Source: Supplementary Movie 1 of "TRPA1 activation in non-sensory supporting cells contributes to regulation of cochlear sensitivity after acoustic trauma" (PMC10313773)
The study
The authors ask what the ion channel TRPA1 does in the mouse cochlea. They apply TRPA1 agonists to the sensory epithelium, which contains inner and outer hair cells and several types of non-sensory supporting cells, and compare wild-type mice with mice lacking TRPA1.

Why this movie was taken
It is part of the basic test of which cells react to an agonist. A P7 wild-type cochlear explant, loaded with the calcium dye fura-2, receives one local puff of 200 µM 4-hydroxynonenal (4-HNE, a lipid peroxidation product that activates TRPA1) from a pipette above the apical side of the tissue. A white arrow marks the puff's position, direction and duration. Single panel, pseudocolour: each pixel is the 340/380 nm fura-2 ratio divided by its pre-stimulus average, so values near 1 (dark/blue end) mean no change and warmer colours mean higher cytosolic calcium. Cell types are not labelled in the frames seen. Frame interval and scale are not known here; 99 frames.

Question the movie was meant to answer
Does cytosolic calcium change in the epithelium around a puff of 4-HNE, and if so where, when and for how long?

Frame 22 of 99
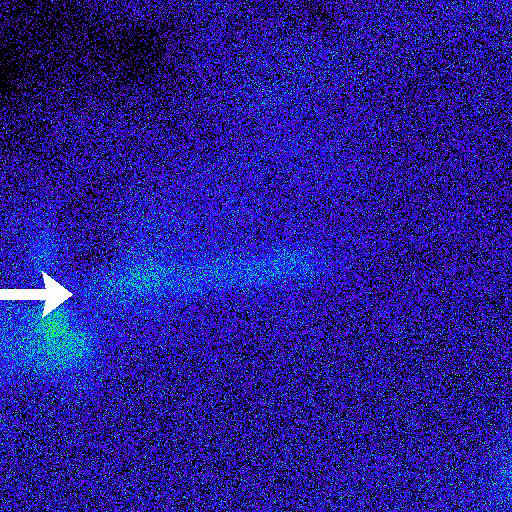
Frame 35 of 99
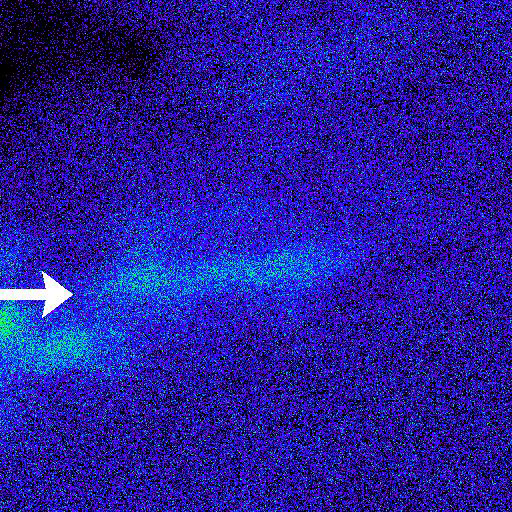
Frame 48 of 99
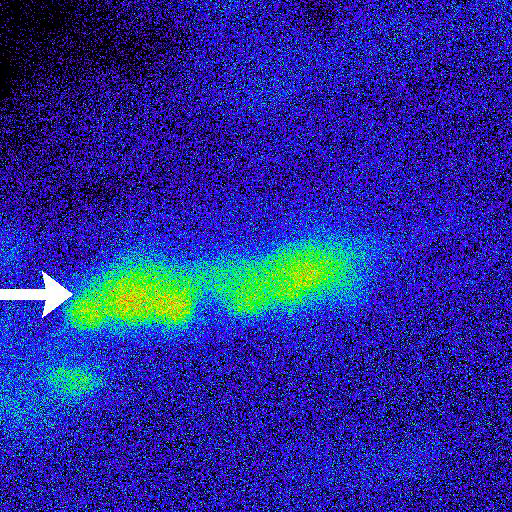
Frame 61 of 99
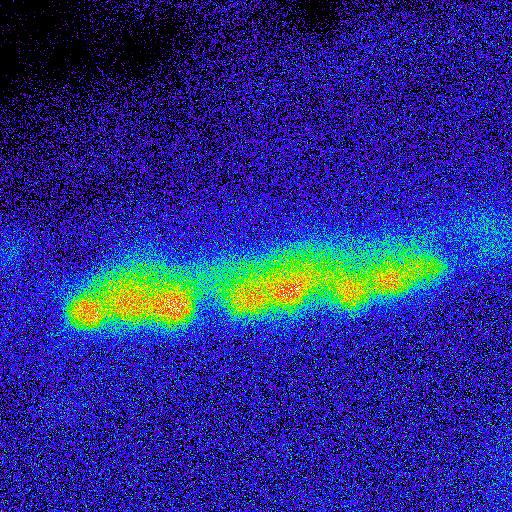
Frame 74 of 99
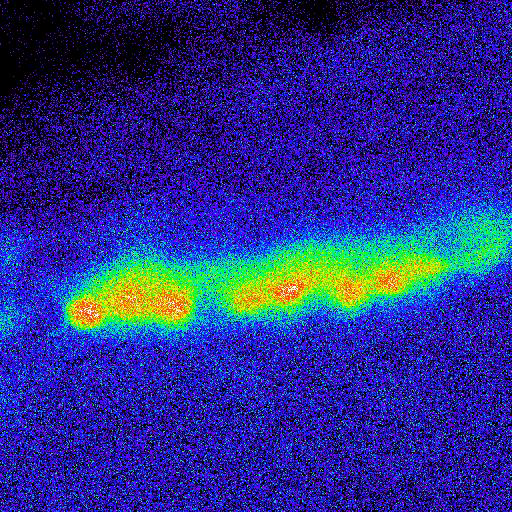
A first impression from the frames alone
A diffuse cell layer repeatedly loads before the compact foci beside it. Seen: the same order occurs three times. The weak diffuse strip is present by frame 17, and strong foci develop along it at frames 40-48. A diffuse bulge extends past the front at frame 51, and compact foci occupy its lower side by frames 54-57. A diffuse patch builds beyond the stalled front from about frame 57-61, and a compact focus forms at its lower side by frames 85-87. The lag varies widely, about 3 frames in one case and more than 20 in the other two. Inference: two cell populations or depths may act in sequence, with a blurred (deeper or different) layer leading and the compact Hensen's-like cells following, so the strongest responders may not be the first to sense 4-HNE. Alternatives are one tall cell whose deeper part rises first, or out-of-focus light from the same cells before they become bright.

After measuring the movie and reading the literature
Border strip rises before nearby Hensen's cell bodies
In one movie, a puff of the irritant 4-HNE first raises calcium slightly in a thin strip at the border between outer hair cells and Hensen's cells, about 25-30 frames before the nearest Hensen's cell bodies switch on strongly; the movie cannot say whether the strip is another cell layer or another part of the same cells.

Three tests that would settle the cause could not be run: there is no depth information, no cell label and no knockout movie. What follows is about timing and place in one explant.

Hensen's cells lie outside the third row of outer hair cells and lean toward it, so their upper ends and bodies project to different places from above. The first reader saw a diffuse strip brighten before the compact foci beside it, three times.

One of the three holds. Between x=170 and 320, about six frames after the puff starts, a narrow segment rises and holds. Its front reaches x=320 by frame 20. It peaks about 25 px to the hair-cell side of the later, stronger peak. The foci there reach half-rise at frames 44-47. The strip's plateau is 31-42% of its own maximum, against 7-9% in the foci (raw channel). A mixture of foci traces cannot make it, at 4 of 10 positions in frames 22-34 and at a fifth, x=348, in frames 35-39. These five are neighbours in one event.

The other five positions go against a general rule. At x=391 and 422 the half-rises coincide, or the strip is later in the raw channel; at 467 the lead shrinks to two frames. Light from the foci is enough to explain these three. At x=88 and 125 there is no lead.

Registered by eye to the paper's stills, the foci fall on low-baseline Hensen's bodies and the strip on the hair-cell/Hensen border. My preferred reading, at about 45%, is that the paper's small initial rise is strongest in the upper, border side of Hensen's cells, exposed first and starting from a higher baseline ratio; the paper links intermediate baseline calcium to shorter delays. A separate layer is close behind at about 35%: the strip rises above a weak, late body at x=215 and moves as a smooth front. The foci's own early step follows the strip so closely (r=0.95-0.98) that it may be strip light.

Movie 2 does not repeat the two-step pattern. It shows the hair-cell side earlier in 7 of 9 columns in puff 1 and 8 of 13 in puff 2, with one and three reversals; some of that may be rim blur.

The paper reports the two steps but, in the figures and passages I read, not their separation in space. Apical-first calcium waves in isolated Hensen's cells are already cited in PMC6830339. What remains is one TRPA1-agonist example with a long delay. Confocal stacks in wild-type and knockout tissue would decide it.

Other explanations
1. A separate cell layer (inner Hensen's row or outermost Deiters' processes): about 35%. For: rise above the weak body at x=215, own smooth front, sharp ends; Deiters' cells carry TRPA1 current. Against Deiters': usually not fura-2 loaded and, when loaded, they respond after Hensen's cells and after repeated puffs. Nothing tested excludes an inner Hensen's row. Supp Fig 2a, c stills show two radial levels of responding cells in the Hensen's band with other agonists, which keeps this rival open.
2. Spontaneous or ATP-linked wave, or pipette leak, acting on the strip: about 15%. For: strip's left end bright in frame 1; separate transients nearby. Against: onset about 6 frames after the puff, sustained. Not testable without a blocker or knockout movie.
3. Out-of-focus light from the same foci: under 5% for case 1, but sufficient for x=391, 422 and 467 and for most of the strip's later rise (not at x=289 and 348, where 3.6-7.5 SD remain at frames 40-47).
4. Display or threshold effect: rejected for case 1 by the raw-channel test.

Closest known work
PMC6830339 (opened), nearest: its discussion says that in isolated Hensen's, young Deiters' and hair cells Ca2+ waves start at the apical pole and spread to the base, citing Lagostena 2001 and others. That primary paper was searched for, not returned and not read. Same: apical-first order. Different: purinergic context, isolated cells.
PMC10313773 (source, opened): same two-step kinetics in Hensen's cells, without spatial separation.
PMC8455828 (opened): ATP transients start apically in inner border cells, about 25 µm/s. Different cell, stimulus and speed.
PMC10342047, PMC6312409: search abstracts only.
What is left as new: one TRPA1-agonist example in which a small sustained border rise precedes the bodies by about 25-30 frames.

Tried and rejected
Blur of foci: rejected at x=174, 215, 250, 289 (and 348 in frames 35-39), accepted at x=391, 422, 467; the two left positions have no lead to explain. Colour-scale error: raw green agrees for case 1 and goes against the claim at x=391 and 422. Repeated frames: none. General OHC-side drift: 0.04 vs 0.13-0.14 in the strip by frames 18-20. Whether the foci have their own early step: could not be decided. First-pass movie 2 half-rises under the arrow overlay discarded; recounted with those rows excluded.

